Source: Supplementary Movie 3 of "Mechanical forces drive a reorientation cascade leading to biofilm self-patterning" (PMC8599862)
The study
The authors grow Vibrio cholerae biofilms between a glass surface and an agarose gel, image them by spinning-disk confocal microscopy at single-cell resolution, and ask how cell growth, contact between cells and adhesion to the surface relate to cell arrangement. The strain here, called WT*, constitutively makes biofilm (vpvC W240R) and lacks the cell-to-cell adhesion protein RbmA, but keeps its matrix polysaccharide and surface adhesion proteins. Biofilm cells are nonmotile.

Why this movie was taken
To follow cell positions over time in the basal layer, next to the glass. Red is mScarlet-I in the cytosol, showing cell bodies; green is mNeonGreen fused to the μNS protein, which forms a single punctum inside each cell and serves as a tracking marker. By the methods, puncta were imaged every 2-10 min and cell bodies only every 1-2 h, so red may update less often. Single panel, a cross-section of the basal plane. Imaging began 8 h after seeding the founder cell and lasts 16 h; 98 frames, so roughly 10 min apart if evenly spaced. Growth at 30 °C. Scale bar 10 µm.

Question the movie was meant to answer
How do cells in the basal layer move as the biofilm grows, and does this differ with position in the biofilm?

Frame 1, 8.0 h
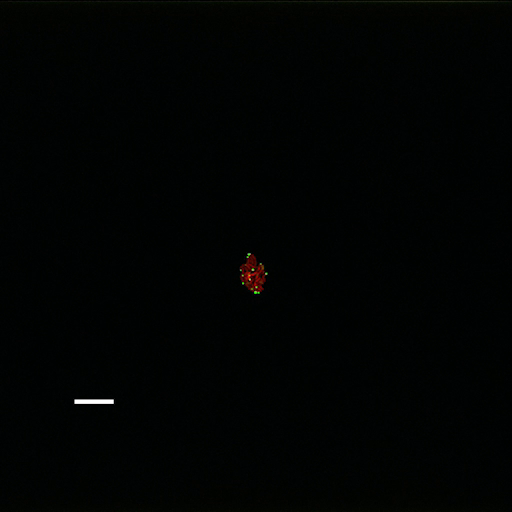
A single Vibrio cholerae founder has become a small, compact clone on the glass, in which any later cell movement must come from growth rather than swimming. From other work, the VpvC W240R variant keeps cyclic di-GMP high, so cells continually secrete Vibrio polysaccharide, while the adhesins Bap1 and RbmC help anchor cells and matrix to surfaces. Without RbmA, neighbouring cells are not tied directly to one another, but they still share the matrix and press together. Each rod elongates and divides, pushing its neighbours outward against surface adhesion and drag and against the confining agarose. The experiment asks how that push is shared: whether basal cells move differently at the centre and at the rim, and how they orient as they do.

At 8 h the basal layer is only about 7 by 10 µm, a few cell lengths across. The mScarlet-I cell bodies are tightly packed with no obvious common orientation, and the outline is slightly elongated, with one cell or small group protruding at one end. Roughly 15 μNS puncta are resolved, suggesting a similar number of cells in this plane; cells above it would not be counted. Many puncta lie near the rim, so the clone has little distinct interior yet. One frame cannot show motion.

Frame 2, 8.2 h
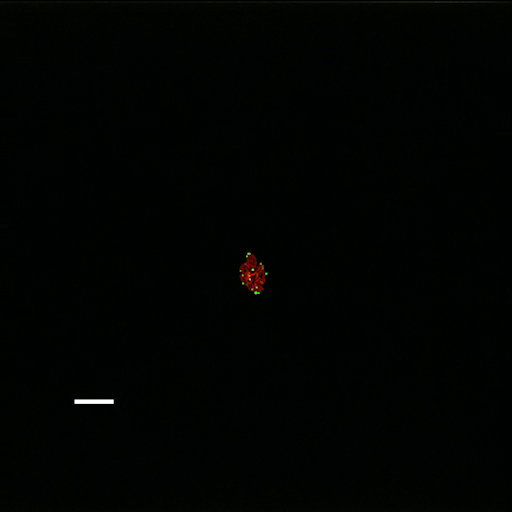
The clone held its arrangement over these roughly ten minutes while growth pushed its edge out just detectably. The μNS puncta keep the same neighbours, and none clearly appears, splits or changes place. This fits nonmotile cells held in place by matrix and surface adhesion, and shows that the puncta are steady enough inside their cells to serve as tracking markers.

The puncta at the two ends of the clone sit about 0.3 µm farther apart, and the mScarlet-I footprint is about 5% larger, so the cell bodies appear to have been freshly imaged as well. Both changes are near the limit of what can be resolved, and mScarlet-I is also slightly brighter. If the cells double in about an hour (a guess for these conditions), a clone with a radius of 4-5 µm would push its rim outward by only a few tenths of a micrometre in this time, and some new cells could go into layers above the glass. No difference between centre and rim can be read yet.

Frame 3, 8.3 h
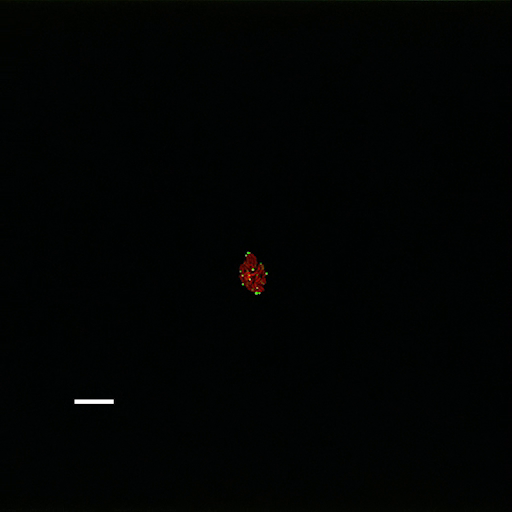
The clone is lengthening as its cells grow, without rearranging. Each μNS punctum that can be followed has the same neighbours as ten minutes earlier, and none clearly splits, vanishes or changes place. The puncta at the two ends move apart by about another 0.3-0.4 µm, making roughly 0.7 µm since 8.0 h. The same direction and size in two successive intervals makes outward growth more likely than positional noise. The mScarlet-I footprint enlarges by a few percent again, while the cell bodies keep the same disordered packing.

Several rim puncta lie at the very edge of the mScarlet-I signal. In other bacteria, large cytoplasmic particles tend to be excluded from the nucleoid and settle near the poles, so these puncta probably mark cell ends rather than cell centres. If so, a cell that pivots or elongates would move its punctum even without travelling, which matters when small displacements are read later.

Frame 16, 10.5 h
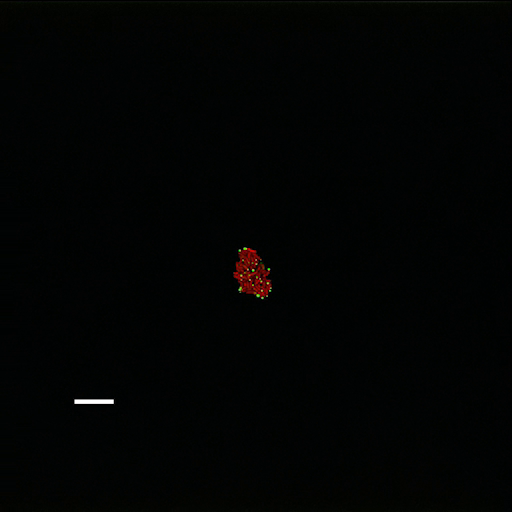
The basal layer is now clearly expanding as its cells grow and divide. Since 8.3 h the clone has spread from about 7 by 11 to 10 by 13 µm, roughly 1.6 times the area, and resolved μNS puncta have risen from about 15 to 25-30. The new puncta probably mark daughter cells, which must assemble their own particle if they inherit none, though cells pressed into this plane from above would look the same.

The movement is gradual and depends on position: a bright punctum near the middle barely shifts, while several rim puncta travel outward by about 1 µm. Each outer cell carries the summed growth of the cells behind it, so this gradient needs no swimming. That the outward speed averages below 0.1 µm per ten minutes makes my earlier one-hour doubling guess look too fast, unless much of the growth enters upper layers.

The mScarlet-I rods form small parallel groups but no clone-wide order, so expansion has not yet produced a distinct centre-to-rim orientation.

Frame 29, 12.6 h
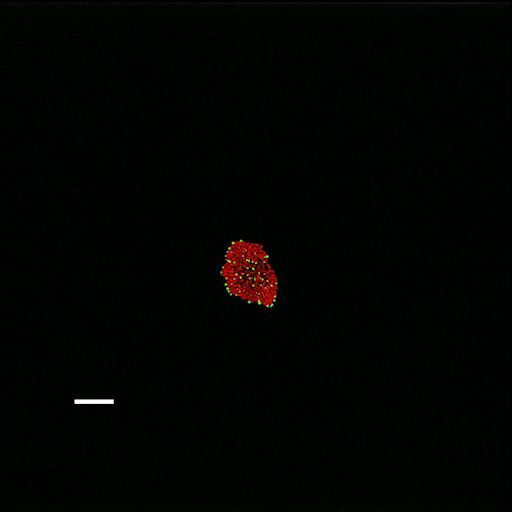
The basal layer is starting to develop a radial pattern as growth pushes its rim outward. Footprint has grown from about 10 by 13 to 14 by 17 µm, doubling in two hours. Rods on some flanks and at one tip now point outward, beginning by about 11.6 h, but along other stretches they still lie oblique to the edge or along it, so the ring as a whole has only weak radial order. Many rim puncta sit at the clone's edge, fitting my guess that μNS marks cell poles.

The bright central punctum still barely moves, while rim puncta shift about 1.5-3 µm, more than before. Part of that gain is not a faster flow: the clone jumps outward between successive frames at 10.6-11.0 h and again at 12.1 h, while between jumps the footprint keeps growing by about 20-25% per hour. Such steps probably mark longer pauses between frames. Movement is not purely radial: one punctum on an indented flank slides along the edge as that indentation fills.

Late in the interval, mScarlet-I in the centre becomes markedly darker than the rim and more broken into short profiles. Compressed central cells are probably tilting away from the glass, which would leave a source pushing outward and aligning its surroundings. Matrix-filled gaps could look similar, and one plane cannot decide.

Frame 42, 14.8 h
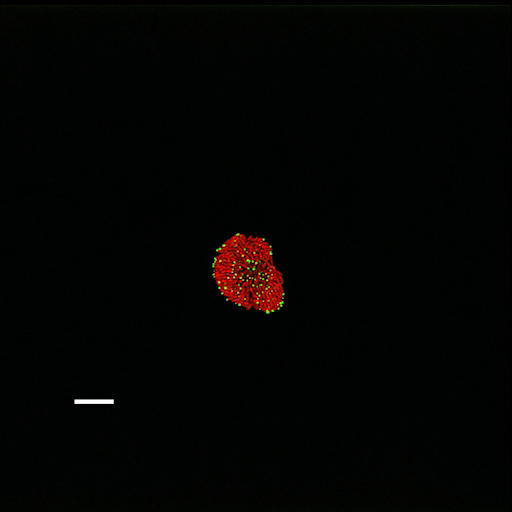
The basal layer is dividing into two regions: a nearly static core and a surrounding ring that moves outward. Rods on roughly half of the circumference now point outward, but those beside the notch and on the adjoining flank still lie oblique or along the edge, so radial order lags behind the flow. The mScarlet-I profiles in the core remain short and dim, which supports central tilting, though it doesn't prove it.

The brightest central punctum and the puncta within about 4 µm of it keep their places and spacing. Uniform growth in this plane should have carried the outer ones about a micrometre, so core cells are probably sending much of their growth upward, growing slowly, or being held by adhesion.

Rim puncta advance steadily, by roughly 1.5-2 µm, and the footprint reaches about 18 by 20 µm. Area rises about 1.5-fold, with no jumps between frames. That is the same 20-25% per hour seen between the earlier jumps, so growth in this plane is steady rather than levelling off.

I suggested that the indented flank was filling, but it remains as a notch. It lies close to the core, so few growing cells push behind it, while the flanks beside it advance.

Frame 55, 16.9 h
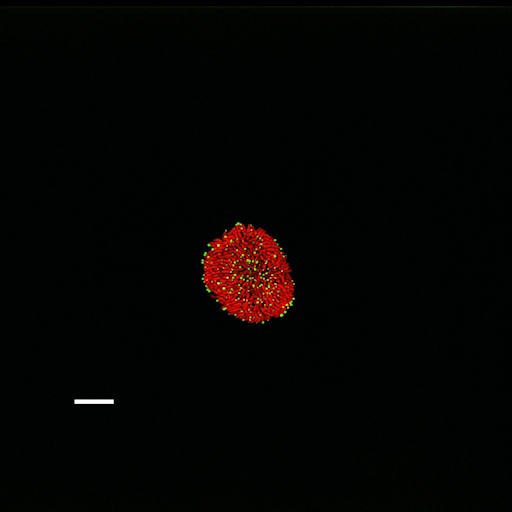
The growing ring keeps moving outward around a core that hardly moves, and the clone is becoming rounder. The footprint grows from about 18 by 20 to 23 by 25 µm, again by 20-25% per hour, while puncta within about 4 µm of the bright central μNS punctum keep their places and those at 4-8 µm shift only about 0.2-0.3 µm. Rim puncta advance about 2-3 µm, slightly more than in the last interval, as the same fractional growth gives on a larger clone.

The notch I thought too poorly supplied to advance has filled progressively, its edge moving 3 µm or more. Growing cells on both sides probably squeeze in and build a deeper growing layer behind it. Rods there look more oblique than radial, as sideways inflow would produce; elsewhere the outward alignment of rim rods is still patchy.

Several puncta that lay within 3 µm of the rim at 14.8 h move less than about a micrometre while the rim goes on, leaving one bright one about 4 µm inside. The static zone is therefore widening as cells of the former ring come to rest. Adhesion may be holding them while growth continues outside. The core's dim, short mScarlet-I profiles persist, still consistent with tilted cells.

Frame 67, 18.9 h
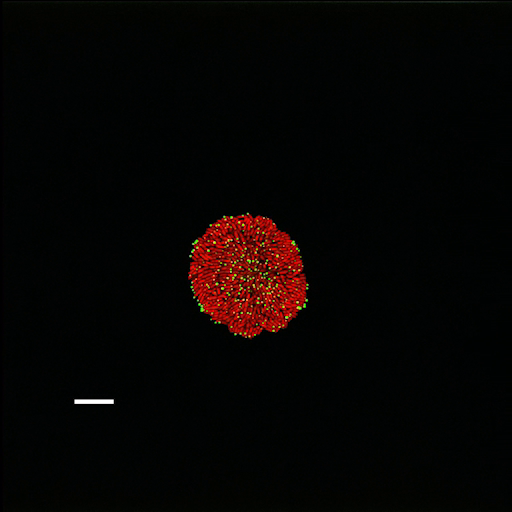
The basal layer expands by flow confined to an outer ring about 4-5 µm deep, while the cells inside it stay put. The footprint reaches about 30 by 31 µm, a 1.6-fold gain in two hours that includes one small jump at 18.7 h, and the rim advances 2.5-4 µm. Puncta starting within about 8 µm of the centre move less than 0.1 µm, those at 10-12 µm about 1 µm and those at the rim about 3 µm. Outward speed thus builds up across the ring, as expected if cells throughout it grow rather than only those at the edge. If the core, roughly half the area, adds nothing in this plane, ring cells must double in about 1.5 h to sustain the gain, which fits a healthy growth rate for the ring but says nothing about nutrients in the core.

The dim, short mScarlet-I profiles persist around the bright central punctum. The punctum left behind earlier also stays put, now roughly 7 µm inside the rim, so the nearly static zone is widening.

The old notch narrows to a cleft as cells on its flanks advance, while a second cleft appears between two bulging groups of radial rods. Without RbmA such groups may separate easily, though uneven adhesion could do the same. Many puncta remain at the very edge as it advances, perhaps because outermost daughters keep the particle at their outward pole.

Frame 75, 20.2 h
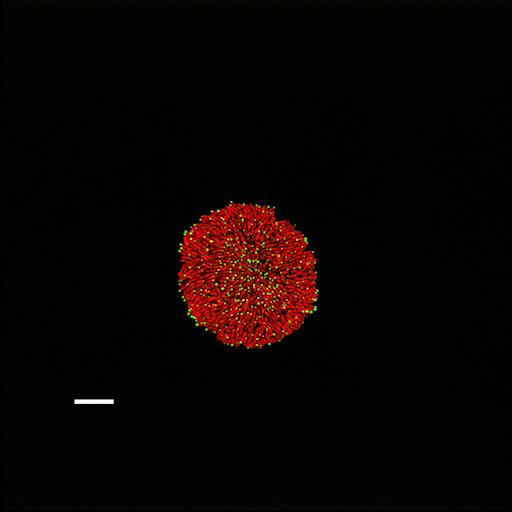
The basal layer keeps expanding at much the same fractional rate, with its growing ring flowing outward around a fixed core. The footprint goes from about 30 by 31 to 35 by 37 µm in 1.3 h, slightly more than the earlier pace because of small jumps near 19.4 and 19.7 h. Rim puncta advance about 2.5-3 µm, puncta 10-14 µm from the centre move 0.5-1 µm, and those within about 10 µm stay within 0.1 µm.

The basal population in the core is no longer growing. Resolved μNS puncta within 12 µm of the centre rise only from 130 to 135, while the whole layer goes from about 215 to 300, so nearly all the gain lies outside. Core cells either divide little or send their daughters upward. Puncta are also more crowded in the core than in the ring, by about 1.4-fold. That suggests a smaller footprint for each core cell, as expected if these cells stand tilted against the glass, although ring daughters that have not yet assembled a particle could give the same contrast.

The clefts prove temporary: both fill as neighbouring radial groups press together, while a new step opens where one group outruns the next. I leaned too far toward lasting separation without RbmA; the edge probably reflects small, shifting differences in growth or drag.

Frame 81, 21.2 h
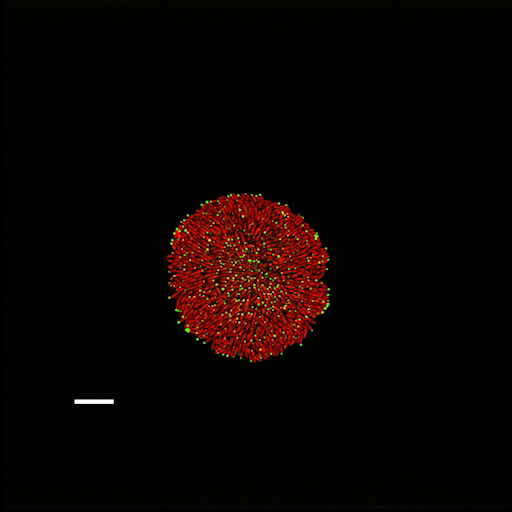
The basal layer keeps spreading by growth throughout its ring, which flows outward around an anchored core. The central μNS puncta, and most others out to about 12 µm, hold their places to within about 0.2 µm while rim puncta move 2-3.5 µm, and the footprint goes from about 35 by 37 to 40 by 42 µm. Until 21.0 h it grows about 1.25-fold per hour, as before, but the last ten minutes add roughly as much as 20-25 minutes would. Such a sudden step, with the mScarlet-I dimming at the same time, probably reflects an acquisition gap rather than faster growth.

The static zone has therefore widened from about 10 µm in the last interval. If those cells barely move, most of the outward push must come from the ring outside them, with core growth presumably going upward or slowing.

At the rim, advancing radial rods close the former step while a cleft opens on another flank, as uneven local growth or drag would produce.

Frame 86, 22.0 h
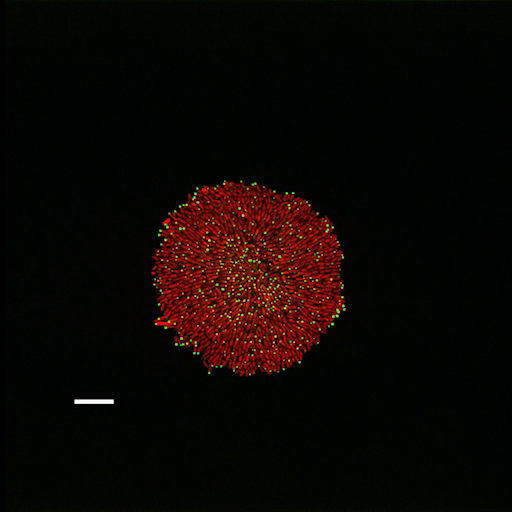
The basal layer keeps expanding as ring growth drives a centre-to-rim velocity gradient. The central μNS puncta keep their places, while the rim travels about 3.5-4 µm. Puncta out to about 15 µm from the centre move only about 0.1-0.2 µm, so the still region ends roughly 9-10 µm inside the advancing rim, and speed builds up outside it. Growth therefore appears to stretch the moving ring around a wide anchored zone, rather than carry every cell outward in proportion to its radius. Core growth may still be entering upper layers, which this plane cannot show.

The footprint widens from about 40 by 42 to 48 by 49 µm. Growth to 21.9 h matches the earlier pace, apart from a slightly larger gain at 21.4 h; the final step then adds about 40 minutes' worth, again with mScarlet-I dimming, supporting an acquisition gap.

The cleft on one flank nearly closes between radial groups. Elsewhere, a few rods project outward beside a ragged recess from about 21.5 h, probably where local growth or adhesion is uneven. They later look unusually bright, perhaps because of higher mScarlet-I content or a flatter position in the plane.

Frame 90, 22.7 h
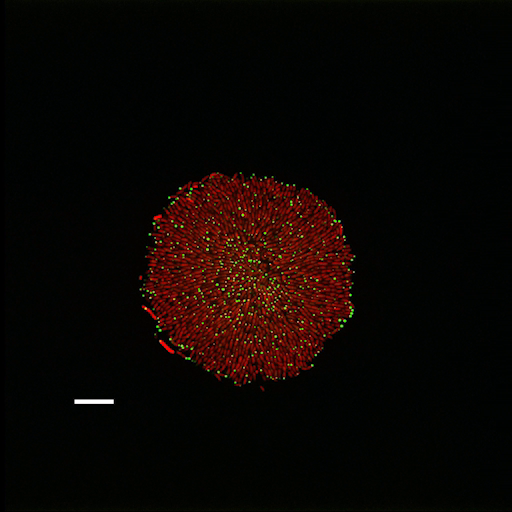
The basal layer keeps expanding from its ring, but a few cells at the rim now behave differently. Until 22.4 h, two unusually bright rods project outward. By 22.5 h they lie obliquely, and by 22.7 h one bright rod lies along the rim while another, apparently separated from the packed cells, lies several micrometres farther along it. If these are the same two, one moved much faster than its neighbours, suggesting that weakly held cells swing and slip at the edge. A newly arrived or loosely attached cell is equally possible, as is the acquisition gap that probably falls at 22.4-22.5 h, where expansion again jumps and mScarlet-I dims. An isolated small cell just outside another flank also suggests loose cells there.

Elsewhere, radial order persists. The footprint grows from about 48 by 49 to 53 by 54 µm and rim cells move roughly 2-3 µm outward, partly filling the ragged recess. The central μNS puncta and the one 11 µm away stay put, leaving the latter over 10 µm inside the rim.

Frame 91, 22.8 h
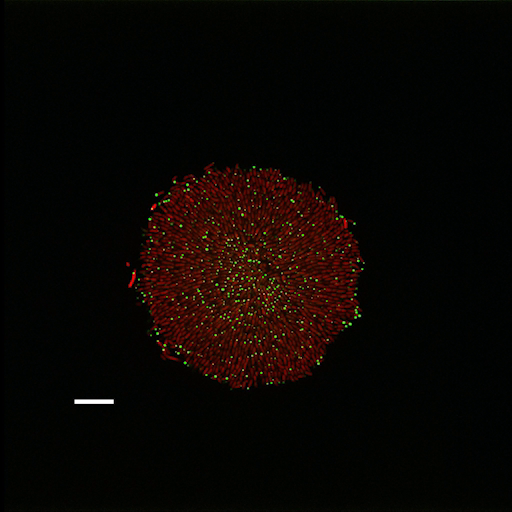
The loosely held cells at the rim change place abruptly, out of step with the ordered expansion. Neither of the two brightest rods is where it was: one site now holds only dimmer rods, and a bright rod lies detached beside another flank, next to a small isolated cell. If it is the nearer of the two, it travelled about 9 µm, far more than ring growth could push it. That would mean weak attachment, which lack of RbmA probably favours, though arrival of a different cell remains possible.

The packed ring behaves differently, with most rods still radial and the rim moving 1.5-2 µm outward. The central μNS puncta keep their places, and puncta out to nearly 20 µm from the centre move no more than about 0.2 µm, so anchorage persists while the ring stretches. The footprint grows from about 53 by 54 to 56 µm across, about three times the expected ten-minute gain, again with mScarlet-I dimming, so an acquisition gap is likelier than faster growth.

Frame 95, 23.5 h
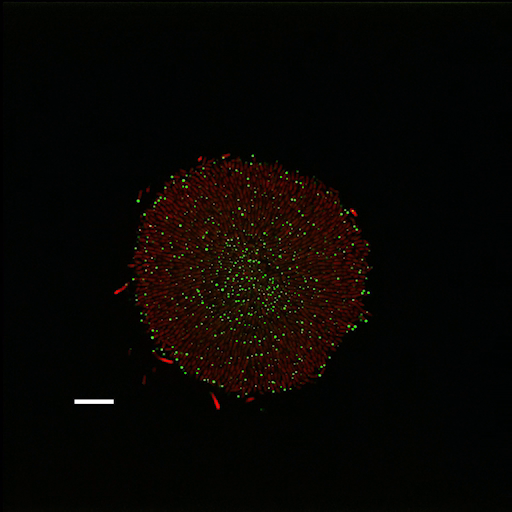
The packed biofilm keeps expanding by ring growth, while loose cells at its edge turn over on their own timescale. The footprint grows from about 56 to 60 µm across without a sudden step, at a rate slightly below the earlier pace, about 17% per hour. Rim cells advance roughly 1-2 µm, unevenly, and the ring stays radial. The central μNS puncta hold their places, as do most puncta out to about 20 µm from the centre, within 0.2 µm, so the static zone is still widening.

The detached rod stays by its flank and pivots outward, its inner end near the rim, as if tethered there. Elsewhere a bright rod lies along the rim at 23.2 h but is gone by 23.5 h, and more isolated cells appear outside the edge, including a 4 µm rod after 23.3 h. Some carry a μNS punctum, so they belong to the same strain. The brightest are two to three times as bright in mScarlet-I as the dimming ring. If that dimming is bleaching, some may be less-exposed newcomers rather than shed rim cells, though the frames cannot settle it.

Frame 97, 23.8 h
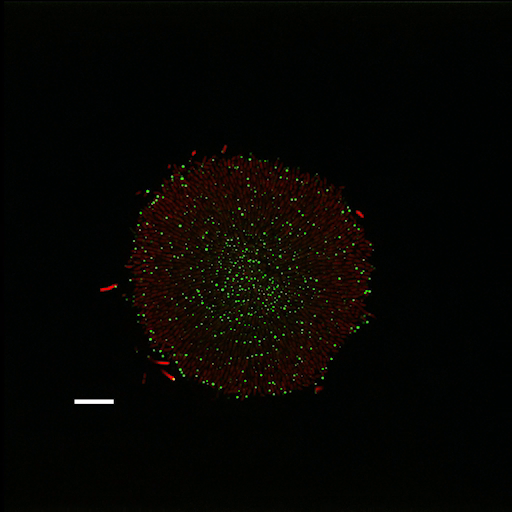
The packed biofilm keeps spreading slowly from its outer ring, while loosely held cells at the edge pivot, slip away or arrive. Most rim cells advance about 0.5-1 µm as the footprint grows from about 60 to 61-62 µm across, close to or slightly below the earlier pace. Central μNS puncta hold their places, and one about 20 µm from the centre moves no more than a few tenths of a micrometre, so the moving ring now surrounds a very broad static zone.

The rod I thought tethered keeps its place until 23.7 h, then shifts about 3 µm outward, leaving a gap at its inner end; any tether has probably stretched or failed. On another flank, a rod lying along the rim swings to point outward, consistent with attachment near one end. Elsewhere, one bright detached rod disappears and another appears about 13 µm away, while a short rod is present only at 23.7 h. Detachment and arrival both remain plausible.

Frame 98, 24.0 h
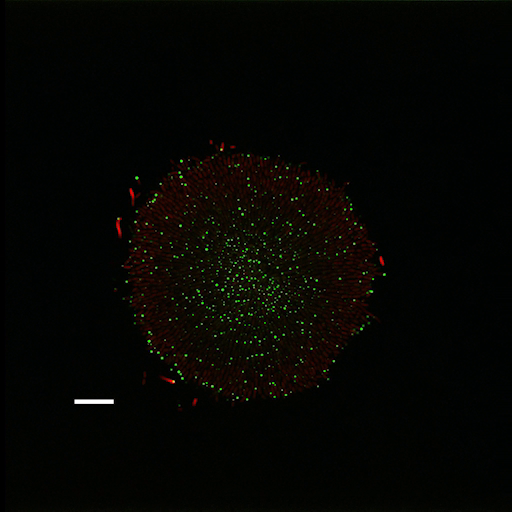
The biofilm ends the movie still spreading from its outer ring while a broad, anchored region stays put. Rim cells advance about 0.5-1 µm as the footprint reaches roughly 62 µm, close to the earlier pace. The central μNS puncta and the one about 20 µm out hold their places. Basal movement therefore depends on position: nearly still cells inside, and outside them radially aligned rods carried outward by growth. Adhesion, with core growth going upward or slowing, would explain this, but one plane cannot separate them.

Loose cells still turn over much faster. The bright rod whose possible tether I discussed is gone from its flank, and two bright rods now lie along the neighbouring one. One is about 15 µm away and could be the same cell, carried by fluid or swimming, or a newcomer. Elsewhere, one of two paired rods disappears while the other pivots about its punctum-bearing end, suggesting attachment near that pole.

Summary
The basal layer spreads because rods secreting matrix grow and push one another against surface adhesion and the agarose. At 8.0 h the clone was about 7 by 10 µm, with disordered rods. By 12.6 h rods on some flanks pointed outward and central mScarlet-I profiles had become short and dim, probably because compressed cells were tilting off the glass. By 14.8 h an almost static core about 4 µm in radius sat inside an outward-moving ring whose radial order was still patchy; that order strengthened gradually and was plain by 20-22 h. If core cells extend upward or stop growing, ring growth supplies most of the basal push, and outward flow should help keep the rods radial. The footprint grew by about 20-25% per hour until late, slowing slightly to about 17% after 23 h, and reached about 62 µm at 24.0 h. Sudden steps near 10.6-11.0, 12.1, 18.7, 19.4, 21.2, 22.0, 22.4 and 22.8 h probably reflect acquisition gaps. Clefts opened and closed at the rim, and from about 22.5 h loose cells pivoted, vanished or arrived there independently of the packed layer.

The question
Basal movement depends strongly on position, and the movie shows this clearly. At every stage, puncta in a central zone hardly moved, and outward speed rose across a surrounding ring to its highest value near the rim. The static zone widened with the biofilm: its radius was about 4 µm around 13-15 h, 8-9 µm by 17-19 h, 12 µm by 21 h, 15 µm by 22 h and 20-25 µm by the end, when the biofilm's radius was about 31 µm. The moving ring stayed roughly 4-9 µm wide, so cells once in the ring came to rest as the rim moved on. Puncta within 12 µm of the centre numbered about 130-135 from 18.9 to 24.0 h, so that part of the basal layer gained almost no cells. If it added nothing to the spread, ring cells must have doubled in about 1.5 h. The cause is answered only partly: upward core growth, slower growth and adhesion cannot be separated in one plane. Tilting alone seems insufficient late on, because clearly radial rods lying in the plane were also static.

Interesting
The brightest loose cells at the rim are two to three times as bright in mScarlet-I as the packed layer, or more by the end (22.8-24.0 h). Some carry a μNS punctum. They could be shed cells or less-bleached newcomers; I am confident they behave differently, but not of their origin. Mixing two differently labelled strains, and deleting flagellar genes, would test arrival and swimming.

Until 22.8 h the interior was as bright in mScarlet-I as the ring, or slightly brighter, but it then dimmed faster and by 24.0 h was about a third dimmer than the outermost 5 µm, roughly where puncta are static. Slow-growing cells may replace bleached protein less quickly, or oxygen may limit fluorophore maturation; tilt could also contribute. The pattern is clear, its cause uncertain. Single-exposure controls, a growth reporter and z-stacks would help.

Puncta are over-represented at the outermost edge throughout, by up to about two-fold. Outer daughters may keep the particle at their outward, perhaps old, pole. I am moderately sure of the polar position but not of inheritance, because outer cells could simply form new particles there. Lineage tracking with frequent cell-body imaging and a pole marker would test it.

